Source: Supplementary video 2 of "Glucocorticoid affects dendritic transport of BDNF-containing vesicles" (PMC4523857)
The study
The authors express fluorescently tagged BDNF, a secreted neurotrophic factor, in cultured rat cortical neurons and film the vesicles that carry it in dendrites. They test whether the synthetic glucocorticoid dexamethasone alters vesicle transport, and whether the glucocorticoid receptor and the protein huntingtin are involved.

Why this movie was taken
It is the control condition (no dexamethasone), an enlarged view of a dendrite from the neuron in Supplementary video 1; a companion movie shows a neuron treated with dexamethasone. Neurons from postnatal day 1-2 Wistar rats, grown on an astroglial feeder layer, were transfected with BDNF-GFP (green; bright spots are BDNF-containing vesicles) and imaged live about 18-24 h later, at about 11-12 days in vitro. Widefield fluorescence, 40x oil objective, buffer at 37 °C. Single panel, one colour, no printed clock or scale bar. Image width 24 µm; 105 s of imaging in 97 frames, about 1 s apart. Which end of the strip is nearer the cell body is not stated.

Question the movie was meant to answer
How do individual BDNF-containing vesicles behave over time in a dendrite under control conditions: do they move, and if so in which directions, how far and how fast?

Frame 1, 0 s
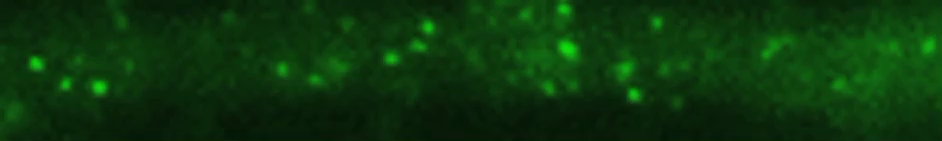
This cortical neuron makes BDNF-GFP, packs it at the Golgi into secretory vesicles and sends them into the dendrite, so each bright punctum is probably one carrier or a few too close to resolve. In other work, kinesin and dynein haul such vesicles along microtubules, with huntingtin promoting BDNF transport through its association with the motor machinery (PMC2776580). Dendritic microtubules of rat neurons run both ways, about half minus-end out (PMC5746200), so either motor could carry a vesicle toward or away from the soma. Long pauses are also expected: in an earlier study of rat cortical neurons, 64% of dendritic BDNF-GFP puncta stayed still or fluttered (PMC1180452). This untreated dendrite gives the baseline of motility against which dexamethasone will be judged.

At the start, the dendrite holds about twenty bright vesicles and at least ten fainter ones spread along 24 µm, some in loose groups of two or three, with stretches nearly empty between them. Matched to the whole-neuron movie, the strip lies in a thick proximal dendrite with the cell body just beyond the hazier end, so movement toward that end is inward and movement toward the dimmer end is outward. The haze probably combines out-of-focus vesicles, BDNF-GFP still in the ER and glow from the soma. The brightest vesicle, near the middle, is slightly elongated and may be two neighbours or one moving during the exposure. One frame cannot separate docked vesicles from travelling ones.

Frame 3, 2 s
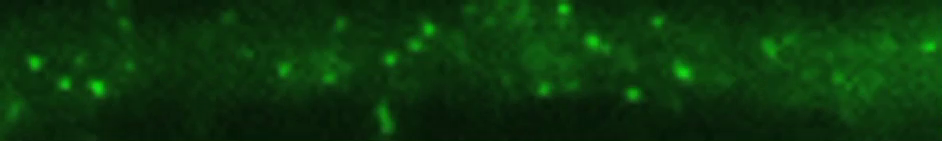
Motors are now carrying a minority of vesicles while most stay put, docked or paused. The three near the dimmer end of the dendrite and the diagonal row of three shift by no more than a fraction of a micrometre. Near the middle, the brightest spot resolves into a bright and a dim vesicle, favouring the two-neighbours reading. The dim one is already displaced at 1 s, and by 2 s the bright one has probably moved about 0.6 µm toward the hazier end. Just ahead, another vesicle seems to cover about 1 µm, then 0.4 µm, the same way. Such uneven steps fit microtubule transport with brief slowing, although one frame per second leaves identities uncertain.

A streak about 0.8 µm long also appears beside the shaft at 2 s, running across it. It is probably a fast vesicle blurred during exposure, perhaps in a side branch or crossing neurite.

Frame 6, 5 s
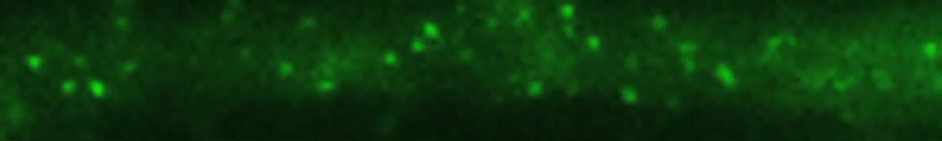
Motors keep one bright BDNF vesicle moving steadily: the carrier ahead of the middle pair advances about 1.1 µm toward the hazier end in 3 s, roughly 0.4 µm each second. Its direction and even pace point to motor-driven transport along a microtubule rather than diffusion, but unknown polarity leaves kinesin and dynein both possible. The bright member of the middle pair stays put, so its earlier movement has ended in a pause. Its dim partner probably runs the same way at about 0.7 µm/s, reaching a faint stationary spot by 5 s, though low signal makes that link tentative.

Below the shaft's middle, another vesicle creeps about 0.25 µm the opposite way, too little to establish sustained transport. The side streak gives way to a spot at the dendrite's edge by 3 s, then fades; this fits a vesicle entering the shaft and leaving focus, but release cannot be excluded. Most others remain docked or paused.

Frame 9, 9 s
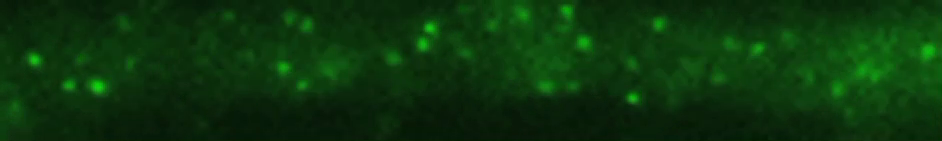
Motors now carry BDNF vesicles both ways within the same short stretch of dendrite, and most runs are brief. Near the hazier end, one dim vesicle advances about 1.1 µm toward that end in just over 3 s, covering about 0.6 µm in the first second and then 0.2-0.3 µm per second. A neighbour ahead of it moves about 0.4 µm the opposite way, mostly after 7 s, so the two approach. Two others nearer the dimmer end shift about 0.5 µm toward that end by 7-8 s, then hold. Between 8 and 9 s, two previously steady vesicles step 0.3-0.4 µm in opposite directions, which rules out drift of the dendrite. Mixed-polarity microtubules or kinesin-dynein switching could explain this.

The bright, elongated carrier separates by 7 s into two dimmer vesicles: one stays, while the other is displaced about 0.4 µm and then cannot be followed. The earlier “one bright vesicle” was therefore probably two overlapping, although splitting of a single carrier is possible. The vesicles at the dimmer end and in the diagonal row remain essentially stationary, consistent with docking.

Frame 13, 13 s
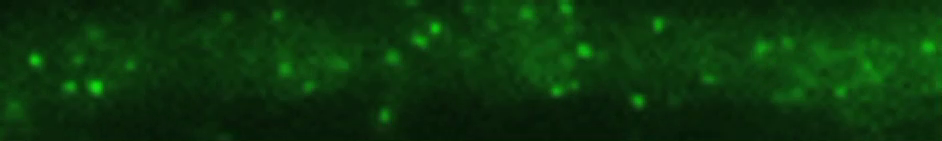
Motors now supply the fastest sustained run so far: a dim BDNF vesicle near the hazier end probably travels toward it along the dendrite's lower edge, covering about 1.0, 0.8 and 0.6 µm in successive seconds from 10 to 13 s. Its smeared profile at 13 s, about 0.7 µm long, fits microtubule transport. In the opposite direction, a vesicle close to the dimmer end covers about 0.75 µm between 10 and 12 s, then stops.

Carriers also meet and part. Two neighbours near the hazier end, 0.7 µm apart at 9 s, overlap as one brighter spot at 10-11 s, then separate or give way to two again; brightness that adds up and falls back favours passing over fusion. Below mid-shaft, another vesicle advances 0.45 µm toward its partner, then slips back slightly.

A vesicle appears beside the shaft at 11 s, elongated across it, and approaches by 0.3 µm and then 0.1 µm, decelerating. This shows that carriers also travel outside the main shaft, probably in a side branch or crossing neurite. One vesicle of an upper pair vanishes after 9 s; focus loss, rapid departure and release remain possible.

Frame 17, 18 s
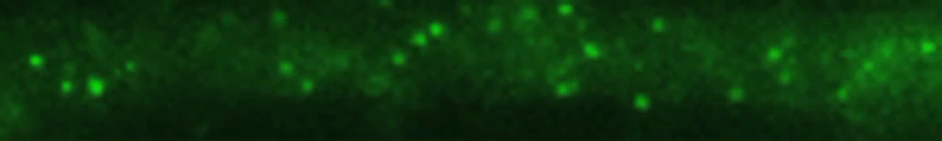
Motors probably reverse one BDNF vesicle near the hazier end while carrying another past it. The lower-edge carrier, smeared over about 0.7 µm at 13 s after running toward that end, is next found about 0.75 µm back toward the dimmer end; it is the only spot on that edge in either frame, so one vesicle turning round is likelier than two trading places. It then covers 0.3 µm and 0.1-0.2 µm per second, as if its motors were stalling or detaching. Just above it, a dim vesicle waits until 14 s, then probably travels about 2 µm toward the hazier end at 0.5-0.7 µm/s. A brighter neighbour creeps 0.45 µm the same way. The opposing runs fit separate microtubules of mixed polarity or different active motors; the turn-round suggests that one vesicle can use both directions.

The side-process vesicle did not settle: it resumes, covering about 0.45 µm between 15 and 16 s, and dims at the shaft's edge, probably leaving focus. Outside the shaft, another faint object races toward the hazier end at roughly 0.6-1.6 µm/s, probably a vesicle in a neighbouring neurite, then is lost.

The vesicles nearest the dimmer end still hold position, strengthening the docking interpretation.

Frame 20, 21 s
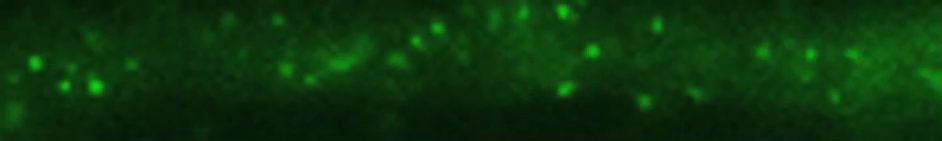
Motors restart the vesicle that had just slowed to a stop along the dendrite's lower edge: after its run toward the dimmer end it holds from about 17 to 19 s, then continues the same way at about 0.5-0.6 µm/s, looking smeared by 21 s. The abrupt change from pause to run fits motor engagement on a microtubule, so a stationary BDNF vesicle is not necessarily docked for good.

Near the hazier end, a bright vesicle disappears after 18 s. A diffuse patch, a short streak and then a new spot lie progressively farther toward the dimmer end, probably one carrier moving at roughly 0.6-1.4 µm/s, though its identity is uncertain. Nearby, a dim vesicle moves about 0.5 µm the opposite way and slows, so traffic remains bidirectional.

Between the docked pair and the diagonal row, hazy BDNF-GFP sharpens into a brighter structure over 1 µm long. Several vesicles or an ER-related compartment coming into focus could explain it; one frame each second cannot establish release. The vesicles nearest the dimmer end stay put.

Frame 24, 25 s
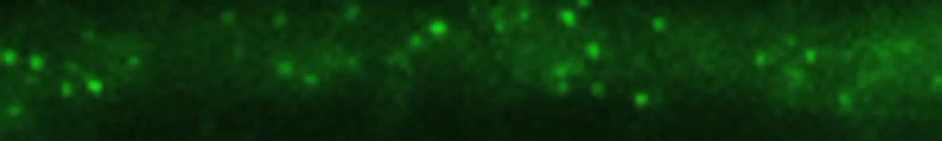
Motors carry the lower-edge BDNF vesicle onward in bursts toward the dimmer end. It covers about 0.75 µm by 22 s, hardly advances by 23 s, then moves another 0.7 µm. By 25 s a smeared patch farther along may be the same carrier at over 1 µm/s. Stop-and-go progress without reversal suggests that its motors pause without losing direction.

Ahead of it, the elongated bright vesicle at that edge dims at 24 s as a second spot appears about 0.9 µm toward the hazier end and then stays put. Two overlapping vesicles probably parted, though splitting is possible.

The long structure noted at 21 s fades and breaks into faint spots, one creeping across the shaft at roughly 0.2 µm/s; this favours clustered vesicles over a stable ER compartment. One of the diagonal row's three vesicles fades, perhaps leaving focus, so that row is less fixed than it seemed. A new vesicle enters past the dimmer end's docked group, which still holds.

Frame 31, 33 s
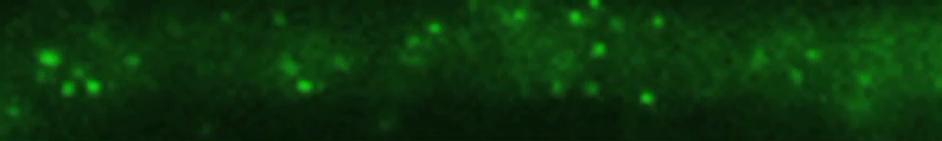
Motors now sustain the longest run so far. The BDNF vesicle that was probably the smeared one at 25 s covers about 1 µm, pauses near mid-shaft from 26 to 27 s, then travels roughly 5 µm toward the dimmer end by 33 s. It moves at about 0.5 µm/s in the first second and 0.8 µm/s in the next, when it is a streak about 1 µm long, then reaches 1.2 µm/s. Its acceleration without reversal fits processive microtubule transport. By 33 s it has probably reached a dimmer stationary vesicle, where the signal brightens; overlap is more likely than fusion.

The newcomer at the dimmer end advances about 0.2 µm/s and meets a vesicle long thought docked. Both then shift toward the hazier end, the resident by about 0.3-0.4 µm, while the two vesicles beside them hold. This weakens the docking interpretation for that resident; shared motors or tethering are possible, but overlap hides their identities.

The diagonal row's faded third vesicle briefly sharpens at 32 s, favouring focus loss over release.

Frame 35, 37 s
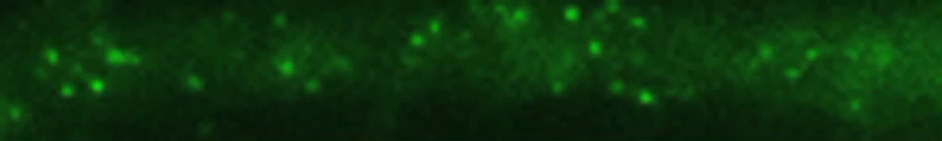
Two BDNF vesicles that met at the dimmer end prove to be separate carriers. They creep together toward the hazier end at about 0.2 µm/s until 35 s, then part: one speeds up to about 0.4 and then 0.9 µm/s, while the other slips back roughly 0.3 µm. Moving as a pair and then recoiling apart suggests a transient link or shared motors, although splitting of one carrier cannot be excluded. The vesicles below them hold.

The long-distance carrier passes the vesicle it met at 33 s, which stays behind nearly in place, confirming overlap over fusion. It covers about 0.6 µm, slows to 0.2 µm, then takes 1.3 and 0.7 µm steps, extending its run toward the dimmer end to about 9 µm without reversal, if identity held.

Below mid-shaft, another vesicle goes the opposite way, about 0.65 µm, decelerating until it parks by 36 s. The diagonal row's third vesicle sharpens and fades again, strengthening the focus explanation.

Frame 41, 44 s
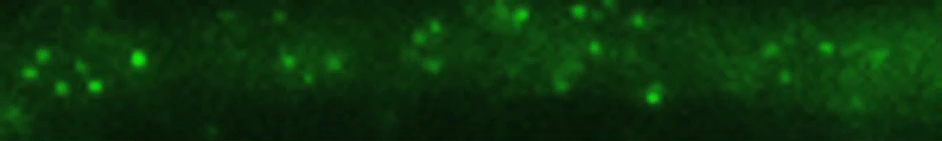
Motors carry what is probably the same long-distance BDNF vesicle right into the docked group at the dimmer end. It steps about 0.6 µm by 38 s, pauses for a second, then seems to pass a bright parked vesicle at about 1.3 µm/s and continue at 0.5-0.9 µm/s. It briefly overlaps a dim vesicle within the group, and by 44 s a new spot lies beyond it, among the residents. If identity held, the run is now about 13 µm with no reversal, suggesting pauses that preserve direction.

The bright vesicle it passed is the one that sped toward the hazier end at 37 s. It stops abruptly at 38 s and holds to 44 s; its smear becoming compact fits motors that disengaged or a carrier that was captured. Near the hazier end, another vesicle moves about 0.5 µm toward that end by 39 s, then parks.

On the lower edge, a dim vesicle appears to shuttle toward a bright stationary one and overlaps it by 43-44 s, though it may be more than one carrier. The docked lower pair barely moves.

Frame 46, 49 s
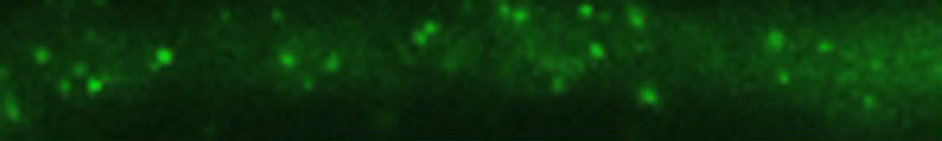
Motors keep the probable long-distance BDNF vesicle moving through the docked group rather than delivering it there. Its spot among the residents is gone at 45 s, and a dim one appears about 0.7 µm farther on, at the limit of the imaged stretch, then fades by 47 s. If identity held, it paused only briefly before continuing without reversal.

The bright vesicle parked since 38 s restarts toward the hazier end, creeping about 0.65 µm in 5 s (0.1-0.2 µm/s). It stretches at 47-48 s and trails a dim spot by 49 s, probably an overlapping carrier being left behind, although a membrane tubule or splitting is possible. Below it, one docked vesicle brightens at 48 s and dims as a streak extends beyond its neighbour at 49 s, suggesting a carrier passing both at over 1 µm/s; the residents stay.

The bright lower-edge vesicle steps about 0.3 µm from its dim partner at 47 s, then slips back, consistent with tethering or opposing motors.

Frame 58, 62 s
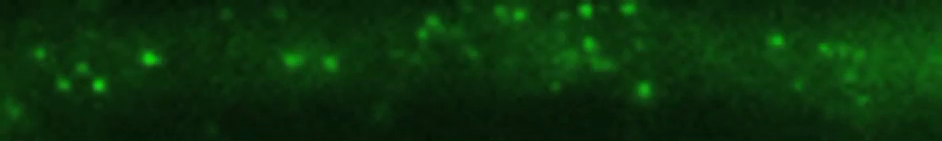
Motors now send a BDNF vesicle on a long run toward the hazier end, opposite to the earlier long-distance carrier. It is first distinct as a dim spot along the lower side of mid-shaft at 55 s, smears at 56 s and advances about 2 µm by 58 s, with one step of 1.2 µm/s. It then slows to 0.3-0.6 µm/s until 60 s and speeds up to about 0.8 µm/s, smeared again by 62 s. A matching spot in every frame gives about 5 µm in 8 s, so its identity is fairly secure. Sustained runs therefore occur both ways, as expected if microtubules have mixed polarity or if vesicles use different motors.

Between the docked group and mid-shaft, a dim vesicle leaves its resting place after 54 s and crosses toward a parked vesicle. By 60 s it is no longer distinct, while the parked one is brighter and broader; overlap is likelier than fusion.

The bright carrier that crept from the docked group reverses, slipping back about 0.4 µm unevenly, perhaps through opposing motors or tethering. The docked group barely moves.

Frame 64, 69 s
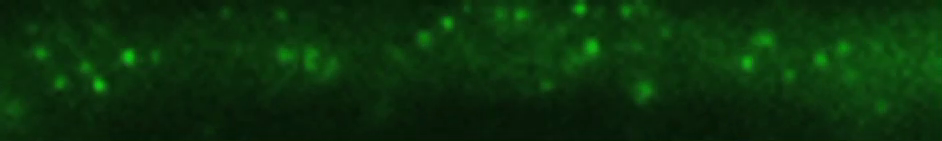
Motors extend the long run toward the hazier end, then slow as the BDNF vesicle nears a parked one. It covers about 1.2 µm by 63 s, then takes steps of roughly 0.8, 0.8, 0.4, 0.3 and 0.2 µm, for a total near 8 µm without reversal if identity held. The smooth slowing could reflect failing motor engagement, opposing motors or crowding. The parked vesicle only wavers, and the two remain separate.

The bright carrier near the docked group rests until 66 s, then moves about 0.6 µm toward the dimmer end, leaving a dim spot behind. This again favours an overlapping companion over a tubule, though splitting remains possible. The docked group stays put, apart from a thin streak briefly joining two residents at 67 s.

The parked pair between this group and mid-shaft blurs into a beaded cluster by 66 s, with separate spots re-emerging by 69 s. Several vesicles shifting in position or focus are likelier than release.

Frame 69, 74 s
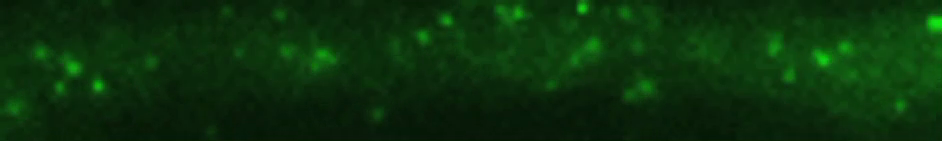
Motors restart the long run toward the hazier end, so the slowing at 69 s was a pause, not arrival. The BDNF vesicle slips below the parked one in small steps (0.2-0.4 µm), smears into a streak at 72 s, then jumps about 0.8 µm before overlapping another resident by 74 s. That adds almost 2 µm, or about 10 µm in all if identity held, still without reversal. Passing a parked vesicle again argues against crowding as a firm block.

In the opposite direction, the bright carrier returns to the docked group, covering about 1.4 µm while slowing only modestly from 0.4 µm/s. The dim resident ahead shifts roughly 0.3 µm the same way before they overlap at 73-74 s; whether they are linked or merely superimposed is unclear. The other residents hold.

On the lower edge, a dim vesicle separates about 0.45 µm from its bright partner and stops, supporting two carriers there. A bright vesicle appears at the hazier limit at 74 s, probably arriving from beyond the imaged stretch.

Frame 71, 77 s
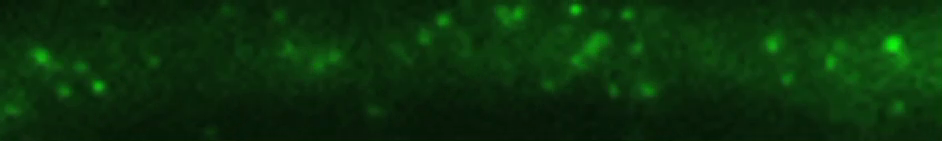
Motors bring the newly arrived BDNF vesicle in from beyond the hazier end, confirming that this stretch exchanges cargo with the rest of the dendrite. The carrier covers about 0.75 µm as a smear by 75 s, then only 0.45 µm, and is compact and bright by 77 s. It is slowing, so its brightening probably reflects less motion blur or better focus rather than added cargo. The faint tail beside it could be a second vesicle.

At the docked group, the carrier and resident that overlapped at 74 s come apart. One vesicle moves about 0.8 µm farther toward the dimmer end and overlaps the next resident, while a dimmer one slips back roughly 0.2 µm. Superimposition or a brief link is therefore likelier than fusion.

The resident overlapped by the long-run carrier dims as a spot appears about 0.8 µm beyond it, then fades; the carrier probably passed and left focus. The lower-edge dim vesicle resumes, moving 0.4 µm farther from its partner, so its stop was a pause.

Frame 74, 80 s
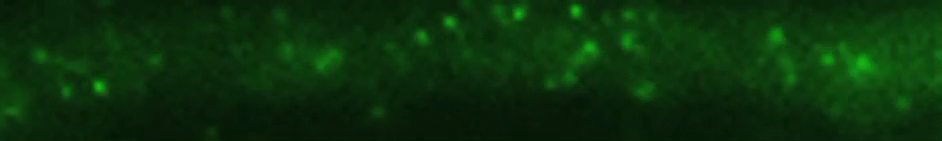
Motors restart the newly arrived BDNF vesicle inward from the hazier end after a short stall. It holds within about 0.2-0.3 µm from 77 to 79 s, edging back toward the hazier end, then is probably the spot about 1 µm farther toward the dimmer end at 80 s. Just before that run, a second lobe lies about 0.3 µm behind it. The lobe is gone at 80 s and the remaining spot is dimmer, so two carriers may have separated, although blur, focus or a stretched membrane could also explain this.

The elongated top vesicle of the slanting mid-shaft cluster, which lies nearer the hazier end than the diagonal row, also resolves: a spot appears beside it at 79 s and lies about 0.4 µm farther toward the hazier end at 80 s, brightest where it nears a resident, probably a carrier leaving the cluster. The dim lower-edge vesicle may have jumped 1 µm toward the dimmer end by 78 s, but is then hard to identify.

In the docked group, the overlapped resident dims at 79 s while its place stays occupied, suggesting its companion left or defocused. The group's brightest lower vesicle holds.

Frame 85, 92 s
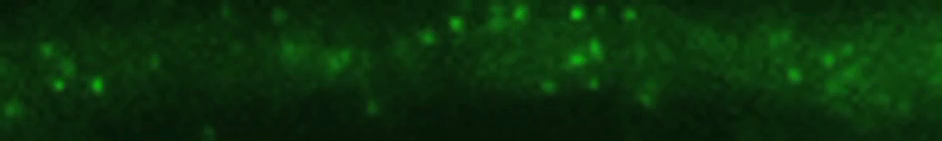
Motors produce mostly short, hesitant movements of BDNF vesicles over these 12 s, and no long run like the earlier ones appears. The carrier that entered from the hazier end advances only about 0.5 µm by 82 s and nearly touches a resident at 84-85 s. It then probably slips back 0.2-0.3 µm by 90 s and dims by 92 s. The resident stays throughout, so fusion is unlikely; opposing motors or a brief tether could explain the retreat, and focus loss, departure or release the dimming.

In the slanting mid-shaft cluster, the lower member creeps about 0.6 µm toward the hazier end, mostly by 84 s. Above it, another vesicle becomes distinct from its bright neighbour by 86 s. Beside the shaft, in the side process, a second vesicle brightens next to a dim parked one at 84 s; at 85 s a spot lies about 0.6 µm closer, at the shaft's edge, and then only haze remains there. A carrier probably entered the shaft while the parked one stayed.

At the dimmer end, two docked vesicles shift just 0.2-0.3 µm, in different directions, while the brightest lower one holds, which supports local tethering rather than dendrite drift.

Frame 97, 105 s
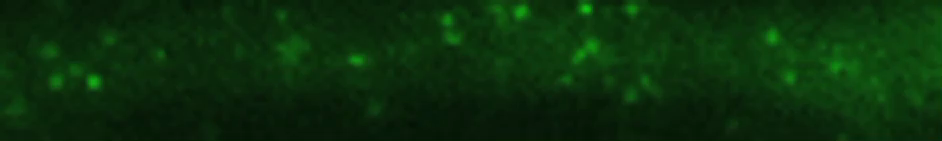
Motors make mostly short adjustments to BDNF vesicles in the shaft as this control recording ends, and no long run appears. The clearest traffic is beside the shaft: at 93 s the dim vesicle parked in the side process is joined by a brighter elongated patch with a tail reaching the shaft's edge. One second later only the parked vesicle remains, which fits a carrier passing through. From 94 to 96 s a faint object outside the shaft moves about 1.1 µm toward the hazier end at 0.5-0.6 µm/s, probably in another neurite.

Between the docked group and mid-shaft, the hazy elongated member of the parked pair becomes one compact, bright vesicle by 100 s and creeps about 0.3 µm toward the hazier end. Improved focus or overlap explains the brightening better than added cargo.

In the upper diagonal row, one vesicle holds until 99 s, then advances about 0.4 µm toward the hazier end, slowing from about 0.2 to under 0.1 µm/s. Its neighbour shifts 0.2 µm the opposite way, and they end side by side, still separate. Opposed motors or loose tethers could explain this.

The brightest docked vesicle wanders 0.2 µm out and back, so “docked” means confined, not immobile.

Over the movie, most vesicles pause or jiggle, while a minority run both ways, usually at 0.5-1.3 µm/s, a few probably for 10 µm or more. This is the baseline for dexamethasone.

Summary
The neuron packs BDNF-GFP into vesicles that motors carry along the dendrite. In other work, kinesin and dynein do this on microtubules of mixed polarity, with huntingtin associated with the motor machinery. Matched to the whole-neuron movie, this stretch is proximal, with the cell body just beyond the hazier end. Here most vesicles paused or jiggled while a minority travelled. Short runs in both directions began within seconds (1-18 s). On the lower edge, one vesicle ran inward from 10 to 13 s, probably turned round, moved outward, paused, and set off again at about 19 s. It was probably the carrier that passed several residents and reached the distal limit of the imaged stretch at 45-47 s. From 55 to 74 s another ran about 10 µm inward, slowing and restarting beside a parked vesicle. A bright vesicle entered from the soma side at 74-77 s, stalled, then made a short outward run. After 80 s movements in the shaft were short, though a carrier still seemed to pass through a side process at 84-85 and 93 s. The lower docked vesicles held within a few tenths of a micrometre throughout, so the dendrite combines a long-range mobile pool with a confined pool, and some vesicles switch between moving and parked.

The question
Largely answered for this dendrite. BDNF vesicles do move under control conditions, in both directions, which the opposing runs at 14-18 s show best. Many displacements are only 0.3-1 µm, with pauses and small reversals. A few carriers probably cover 10 µm or more (outward, up to about 19 µm, 19-47 s; inward, about 10 µm, 55-74 s), usually at 0.5-1.3 µm/s while running. An earlier study of rat cortical dendrites found 64% of BDNF-GFP puncta still or fluttering and a mean of 0.47 µm/s for the rest (PMC1180452), a similar pattern. The stationary majority is clear from comparing 0, 18, 37, 74 and 105 s. Long tracks are less secure, because crowding, focus changes and sampling at about one frame per second allow identity swaps; the outward track is weakest at 24-25 s, where it needs a jump of almost 2 µm. Directions can be called outward or inward, but the motor responsible cannot be named, because dendritic microtubules run both ways. One dendrite cannot establish averages or any dexamethasone effect.

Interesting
First, the long-run carriers paused and passed parked vesicles without reversing (25-47 s, 55-74 s), although the outward one probably turned round once, at 13 s, before its run. Vesicles may keep a directional bias for tens of seconds yet still be able to switch, perhaps by changing motors or microtubules. Confidence is moderate, limited by identity. Faster imaging of sparsely photoactivated BDNF, with microtubule polarity mapped by EB3, would test this.

Second, the docked group persisted while carriers passed through, and one vesicle that had paused there left and probably returned (36-74 s). This could be a capture site, perhaps near synapses. Confinement is well supported, but its cause is a guess. Labelling PSD-95 and actin, then perturbing actin, would test it; a pH-sensitive BDNF tag would show whether release occurs there.

Third, two vesicles crept together, then one sped away as the other slipped back (33-37 s), suggesting a brief tether or shared motors. Confidence is low, since overlap could mimic it. Two-colour, super-resolved tracking could test for correlated motion beyond chance.

